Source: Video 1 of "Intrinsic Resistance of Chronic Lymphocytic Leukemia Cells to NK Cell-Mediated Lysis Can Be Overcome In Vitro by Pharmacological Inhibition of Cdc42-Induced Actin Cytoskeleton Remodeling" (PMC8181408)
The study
The authors co-culture human CLL cells with NK cells, which can kill them through a contact zone called the immunological synapse, and examine the actin cytoskeleton of the CLL cells during the encounter.

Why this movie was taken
To follow individual encounters live. Target cells are MEC-1, a human CLL line stably expressing mEmerald-Lifeact (green, labels actin filaments in the CLL cells only). Effectors are NK-92MI cells loaded with CellTracker Orange CMRA (red), mixed 1:1. SYTOX Blue in the medium (blue) enters cells that have lost membrane integrity. No drug treatment is mentioned for this movie. Single merged panel, confocal, 37°C and 5% CO2; stacks of 4 slices 2 µm apart were acquired every 4 min. Whether one slice or a projection is shown is not stated. Printed clock 0 to 56 min; no scale bar visible in the frames provided.

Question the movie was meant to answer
How, if at all, does actin in a CLL cell change over time in contact with NK cells, and does the CLL cell survive or die?

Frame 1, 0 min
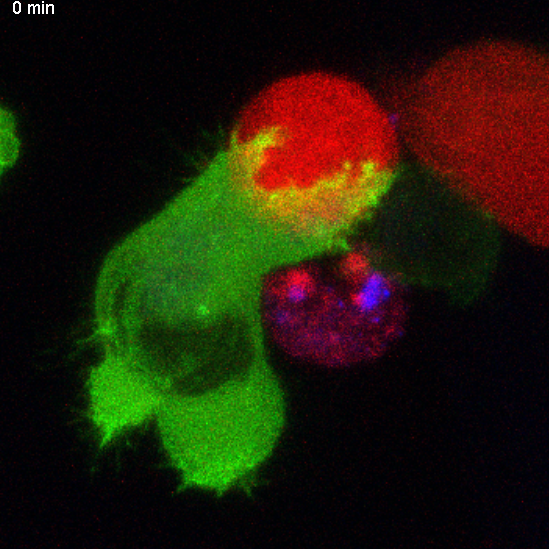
An NK cell kills by forming an immunological synapse with its target and releasing perforin and granzymes into that contact. The target's cytoskeleton may also respond: in breast cancer cells, rapid actin accumulation at the synapse has been linked to resistance to NK killing. This experiment asks whether CLL cells do something similar, using Lifeact to report actin in the CLL cells only, CMRA to mark NK cells and SYTOX Blue to report lost membrane integrity.

At clock 0 an encounter is already established, so its start was missed. An elongated CLL cell holds a round NK cell at one end, and Lifeact forms an irregular, bright rim that follows the NK surface, probably ruffles or a lamella cupping it. Because NK cells carry no Lifeact, this actin belongs to the CLL side, although overlap in depth could exaggerate the wrapping. Diffuse Lifeact fills the cytoplasm, and fine filopodia-like spikes mark free edges. The lobes at the opposite end may be parts of this cell or tightly attached neighbours.

The CLL cell shows no clear SYTOX entry, so it appears intact. Beside it, a granular CMRA-positive cell contains SYTOX and is probably a dead NK cell; how it died is unknown. A second NK cell touches a CLL cell with very weak Lifeact.

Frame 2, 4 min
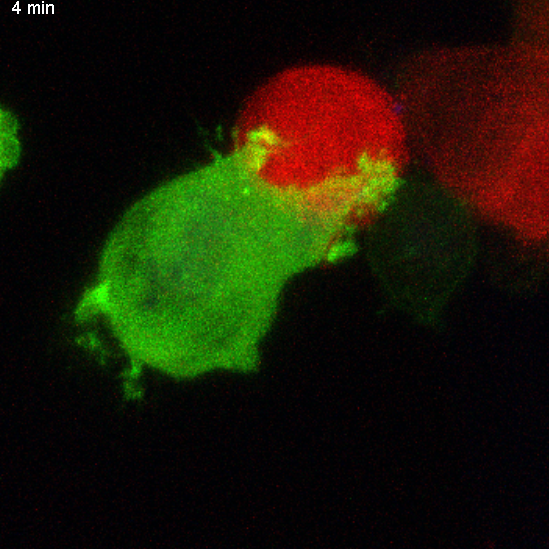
The CLL cell keeps its grip on the NK cell while reorganising the rest of its body. Its two far lobes are gone and the outline is more compact, so the cell has probably pulled them in by actomyosin contraction. Ragged Lifeact-positive tags at that end look like retraction remnants, which favours the lobes having belonged to this cell. The dark hollow inside the cell has also nearly vanished; contraction alone need not do that but a focus shift would, so lobes or attached cells leaving the plane remain possible.

Lifeact still forms an irregular rim against the NK cell. It has been remodelled, with a broader ruffle at one shoulder and a small actin-rich protrusion just below, so the actin here is dynamic while the contact holds. Retraction could have several causes, and it is not by itself a sign of death: the CLL cell still shows no clear SYTOX entry.

The SYTOX-positive NK cell has left the view, probably by drifting off or out of focus. The weakly labelled CLL cell has changed shape but remains beside its NK neighbour.

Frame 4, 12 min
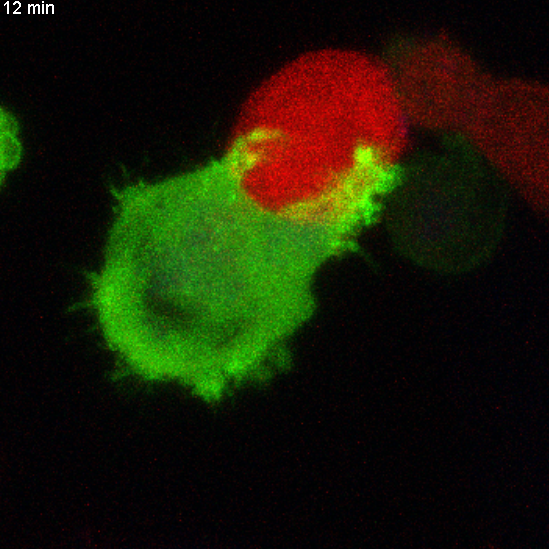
The CLL cell is alive and motile rather than collapsing: its far end cycles between protrusion and retraction while the contact holds. By 8 min it has lengthened and pushed out two rounded lobes; by 12 min these are gone, leaving a broad Lifeact-rich band fringed with ruffles and fine spikes. This return supports the lobes being this cell's own, and makes the earlier retraction look like part of a cycle rather than a one-way contraction.

At the contact, Lifeact becomes brighter and more continuous along one flank of the NK cell, probably through local actin polymerisation, though folded membrane or overlap in depth could add signal. The NK cell has elongated and appears to nestle deeper into this cup. Whether the actin protects the CLL cell cannot be judged yet, but SYTOX shows no clear rise inside it.

The weakly labelled CLL cell has lost its tapered end and rounded up, probably by detaching or contracting, also without clear SYTOX entry.

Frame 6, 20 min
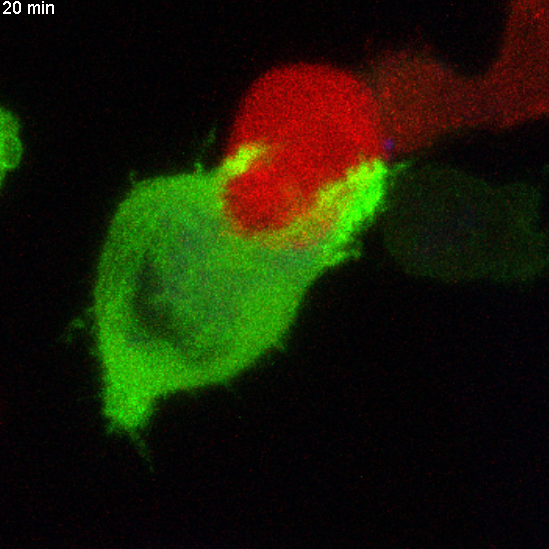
The CLL cell is concentrating actin at the NK contact while its opposite end narrows to a single stalk. The broad ruffled band there is replaced by 16 min by one short, actin-rich process, which persists at 20 min with a fine trailing fibre; most of the surrounding ruffles and spikes are lost. This could be a uropod-like tail or an adhesive foothold; the cell does not travel far enough to tell.

At the contact, Lifeact brightens and consolidates into a dense band along one flank, with a smaller bright patch opposite. The NK cell's embedded end stays as a rounded lobe below these two shoulders, little deeper than at 12 min, so actin keeps accumulating after the deepening has largely stopped. The cup is therefore probably gripping a lobe already in place rather than still drawing it in. Sustained accumulation fits an actin response at the synapse, but protection remains unproven.

SYTOX still does not clearly rise in the CLL cell. A small positive spot, present since 0 min where the NK cell meets its neighbour, is probably attached debris. The weakly labelled CLL cell stays round until 16 min, then elongates, so its rounding was not terminal collapse.

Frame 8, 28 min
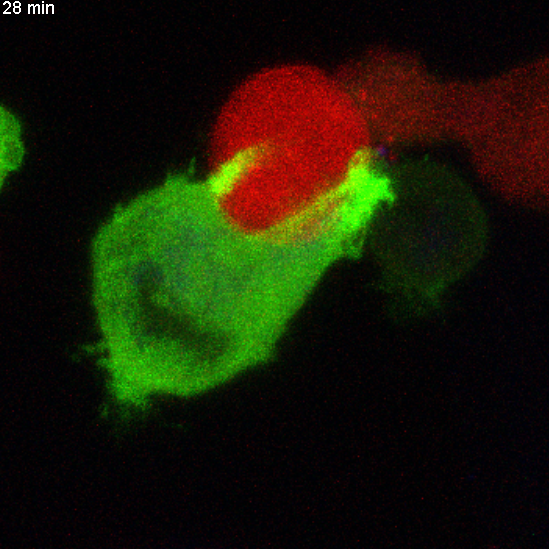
The CLL cell keeps its actin-rich grip on the NK cell, a contact now lasting at least 28 min, while continuing to remodel its opposite end. The tail-like stalk is gone by 24 min, leaving a rounded edge, and by 28 min a short, ragged actin-rich tip has formed near the same place. So the stalk was transient, which makes a stable uropod less likely and fits repeated protrusion and retraction.

At the synapse, Lifeact on the broad flank gathers into a compact, very bright mass at the outer shoulder, while the opposite patch lengthens along the NK surface. Actin is probably polymerising or flowing toward the cup's edges, though membrane folding could contribute. The embedded NK lobe persists, but its waist has smoothed, so squeezing is not clearly increasing.

The faint SYTOX-channel haze inside the CLL cell has been there since 0 min, at less than half the signal of the dead NK cell seen then. It forms a patchy network with a tongue reaching into the actin-rich flank, so it is probably organelle autofluorescence, perhaps mitochondria, rather than dye entering the nucleus; survival continues without proving protection. The weakly labelled CLL cell rounds again and switches its protrusion to another side, so it too remains motile.

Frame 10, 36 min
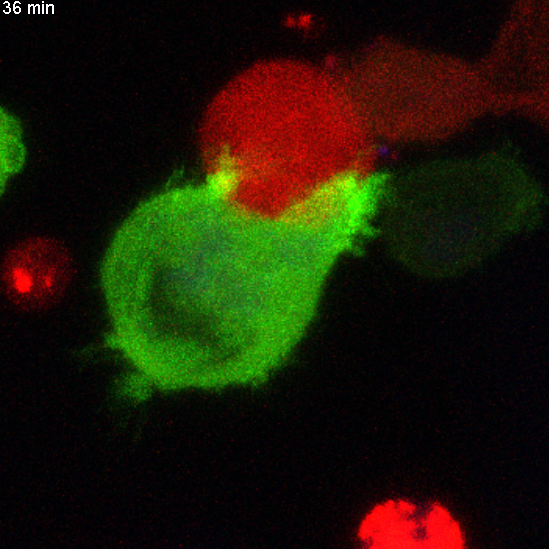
The CLL cell rounds up and loosens its cup around the NK cell without letting go. Lifeact on the broad flank stays dense and spreads at 32 min, then by 36 min is smaller and frays into spikes pointing away from the NK cell. The opposite patch shrinks from a long band to a compact spot. The NK cell's embedded lobe becomes shallower and tapered, so the NK cell is probably backing out, being pushed out as the CLL cell rounds, or losing its actin grip; a focus shift could contribute. The synaptic actin is therefore long-lived but not steadily accumulating.

At the far end, the ragged tip retracts to a small tag with fine fibres, probably adhesions left behind as cortical tension rounds the cell. Rounding can precede death, but SYTOX still shows no clear rise.

The weakly labelled CLL cell rounds, then extends away from the actin-rich shoulder. Two other CMRA-positive bodies arrive, neither touching the main CLL cell.

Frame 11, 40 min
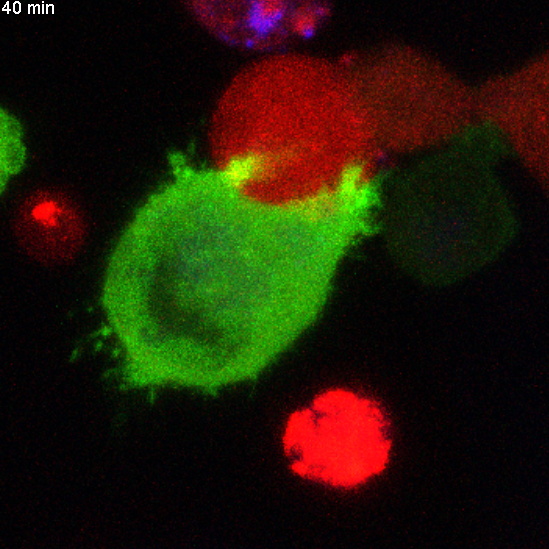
The CLL cell still holds the NK cell, and its synaptic actin shifts position rather than fading. Lifeact in the compact patch brightens and spreads over the NK surface, while the opposite flank thins near the base and raises a finger-like, actin-rich projection alongside the NK cell. The embedded NK lobe is shallower and blunter, so it is probably still easing out while the CLL cell renews its grip at the cup's edges. A new tuft of spikes beside the contact shows that protrusion continues nearby.

At the far end, the tag gives way to short spikes and scattered Lifeact-positive dots, probably retraction fibres or membrane fragments left on the substrate. SYTOX still does not clearly rise in the CLL cell, so rounding has not led to membrane failure.

A SYTOX-positive, CMRA-labelled dead cell appears beyond the NK cell, possibly the earlier one returning. The bright CMRA-positive body approaches without contact, probably drifting, as it has no polarised shape. It is small, round and carries a weak, even SYTOX-channel signal that the attached NK cell lacks, so it may be a failing NK cell, though its very strong CMRA could add some signal. The weakly labelled CLL cell rounds its body and extends an actin-rich tip toward its NK neighbours.

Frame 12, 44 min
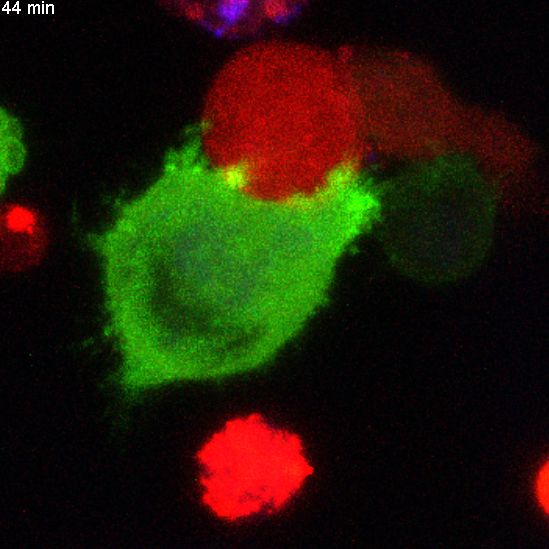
The CLL cell is spreading again, so the rounding of the last few frames was reversible and not an early step of death. Its smooth outline becomes angular: spikes sprout from a new corner on one side, and the far end draws into a point with faint trailing fibres. The straighter edges between these corners probably reflect cortical tension between new footholds. Most of the dots left there earlier fade, as detached fragments or out-of-focus fibres would.

At the synapse, the tuft beside the NK cell grows into a ruffled shoulder reaching its flank. Meanwhile the compact Lifeact patch shrinks to a spot, and the opposite finger shortens into a dense mass. Actin is thus being redistributed around the contact while the NK cell stays seated in a shallow cup. SYTOX does not clearly rise.

The weakly labelled CLL cell withdraws its extension and rounds against its NK neighbours. Where the extension was drawn in, Lifeact gathers in a patch at its NK-facing edge, about twice as bright as the rest of the cell; this could be a small contact response or the folded remains of the extension. The bright CMRA-positive body moves past without contact, supporting passive drift.

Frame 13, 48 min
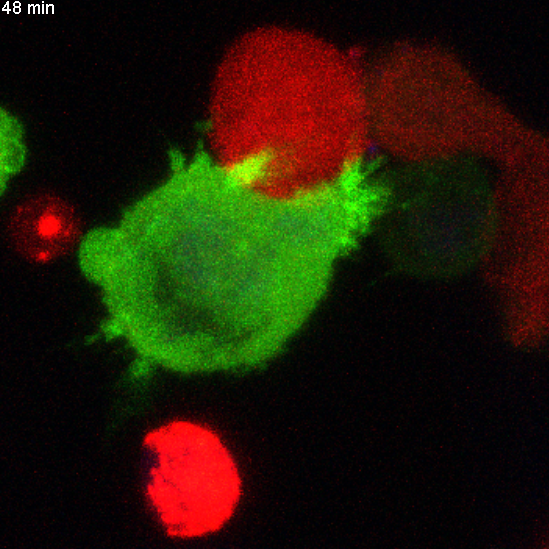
The CLL cell gives up its new footholds and rounds again, so the spreading at 44 min was brief, another turn of the protrusion-retraction cycle. Its far point pulls in, leaving a small Lifeact-positive tag with faint trailing fibres. Where the spiky side corner stood, a smooth bulge without a bright actin rim appears, probably a bleb pushed out by cortical pressure, though a rounded lobe is possible. One bulge does not indicate apoptosis, and SYTOX still shows no clear rise.

At the synapse, the shrunken Lifeact spot regrows into a bright wedge over the NK surface, so the actin response there is recurrent. The opposite mass opens into a brush of spikes, many pointing away from the NK cell toward the weakly labelled CLL cell; this actin is therefore not devoted solely to the synapse. The NK cell lengthens but stays seated.

A second NK cell extends along the far side of the weakly labelled CLL cell, which remains round without clear SYTOX entry.

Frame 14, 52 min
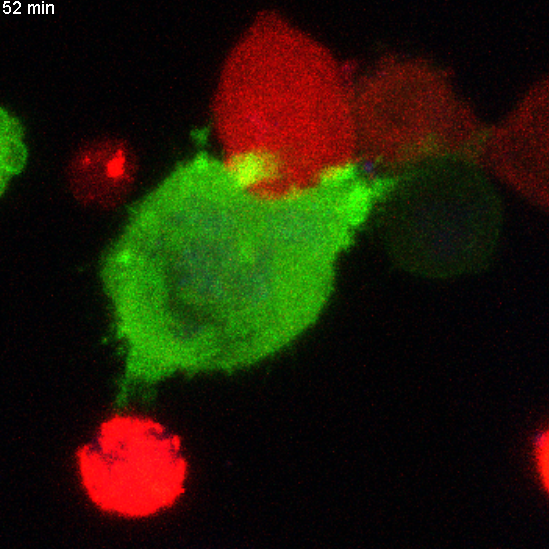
The CLL cell takes back its bulge and puts out new footholds, so it is still regulating its cortex after 52 min of contact. The smooth bulge is gone, leaving a small Lifeact-rich spot near its site. This fits a bleb that regained an actin cortex and was pulled in, rather than the onset of apoptotic blebbing. The far end draws into a blunt corner with two thin processes. They point toward the bright CMRA-positive body, but contact is not clear and attraction cannot be inferred.

At the synapse, the Lifeact wedge persists as a rounder patch, and the opposite brush condenses into a dense mass with a finger reaching the weakly labelled CLL cell. The NK cell narrows to a point at its free end but stays seated. SYTOX still does not clearly rise in the CLL cell.

The second NK cell withdraws from the weakly labelled CLL cell's far side. Lifeact again lines that CLL cell's NK-facing edge, as a band with a small projection, after the patch seen there at 44 min had largely gone at 48 min. So this weaker actin comes and goes, as recurrent ruffling would; a brief contact response or overlap with the bright cell's finger is also possible.

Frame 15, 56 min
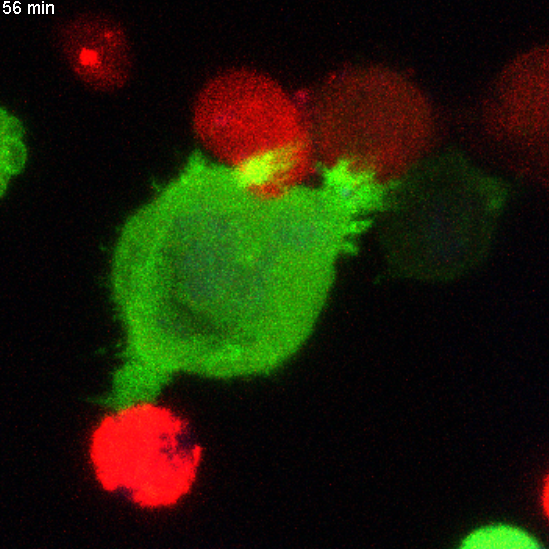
The CLL cell survives to the end of the movie with its actin still active, but it is now redistributing its contacts. The original NK cell loses its pointed end and its visible profile halves, keeping a rounded body and a narrow foot. Because the CLL cell's own outline hardly changes in size, the NK cell has probably contracted or lifted out of the plane rather than the whole view losing focus. It stays attached mainly beneath the Lifeact patch, which elongates over its surface. A gap now separates it from the opposite actin-rich shoulder. That shoulder broadens into a spiky ruffle against the neighbouring NK cell, so the CLL cell may be starting a second contact.

The two thin far-end processes give way to one broad protrusion that reaches the bright CMRA-positive body. They appear to touch, but without a bright Lifeact rim, so a synapse-like response is not evident; the body's weak, even SYTOX-channel signal suggests it may no longer be a working NK cell.

The weakly labelled CLL cell's Lifeact band is replaced by a patch on its far corner, favouring transient ruffling over a sustained synaptic response. At the edge of the view another, strongly Lifeact-positive CLL cell appears, smooth and rounded, with clear SYTOX-channel signal, so it is probably dead or dying; how is unknown. The two CLL cells followed here show no such rise: persistent, shifting synaptic actin accompanies survival, but protection remains unproven.

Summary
An NK cell kills by delivering perforin and granzymes across an immunological synapse; here the CLL cell meets the NK cell with actin and survives the recording. At 0 min contact is already established, and Lifeact forms a ragged rim against the NK cell. Between 8 and 12 min a lobe of the NK cell sinks about a third deeper into the cup. By 20 min the actin has consolidated into a dense flank and a smaller opposite patch around that lobe. From 32 to 36 min the CLL cell rounds, its synaptic actin frays and the lobe becomes shallower, yet the cells stay attached. The opposite patch then brightens, shrinks and regrows (40–48 min), so the response is recurrent. Meanwhile the CLL cell's far end repeatedly protrudes and retracts, and a probable bleb at 48 min resolves by 52 min. At 56 min the original NK cell's profile has halved, and a gap separates it from the actin-rich shoulder, which faces a neighbouring NK cell. SYTOX never clearly rises in this CLL cell; its faint haze is present from the start.

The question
The movie answers partly. Actin in the CLL cell is concentrated at the NK contact throughout, most densely from 16 to 32 min, then redistributes without disappearing (36 to 56 min). The CLL cell keeps its membrane integrity and motility for 56 min, and the weakly labelled CLL cell also shows no clear SYTOX entry. A third CLL cell enters at 56 min already SYTOX-positive, with an unknown history. In the study's second movie, a CLL cell without a sustained dense actin cup rounds up beside NK cells, then breaks into blebs and fills with SYTOX between 44 and 56 min. That shows what death looks like in this assay and fits a link between actin and survival, but it compares only one cell with one. This movie does not show how the actin response begins, because contact precedes 0 min, nor whether actin causes survival: there is no actin perturbation and no evidence that the NK cell released its granules. SYTOX reports late membrane failure, so sublethal damage or later death remains possible.

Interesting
First, Lifeact is strongest at the shoulders of the contact and weaker over the embedded NK lobe (20, 36 min). This could be a section through an actin ring that grips the NK cell; confidence is moderate, since overlap in depth could mislead. Faster volumetric imaging with a membrane marker would test it.

Second, the weakly labelled CLL cell survives beside NK cells with only brief Lifeact patches at its NK-facing edge (44 and 52 min). Strong synaptic actin may be unnecessary, or those NK cells may never have attacked; confidence is low because its reporter is dim. In breast cancer cells, silencing CDC42 or N-WASP reversed the resistance that goes with synaptic actin (PMC10585106). Granule-release reporters and Arp2/3 inhibition in CLL cells before mixing would test this here.

Third, the CLL cell's late contact with the bright CMRA-positive body lacks a bright actin rim (56 min). That body carries a weak, even SYTOX-channel signal and may be failing, so the response may require a functional NK cell, or may simply need longer; confidence is low from one frame. Comparing live NK cells, fixed NK cells and coated beads from first touch would separate these.

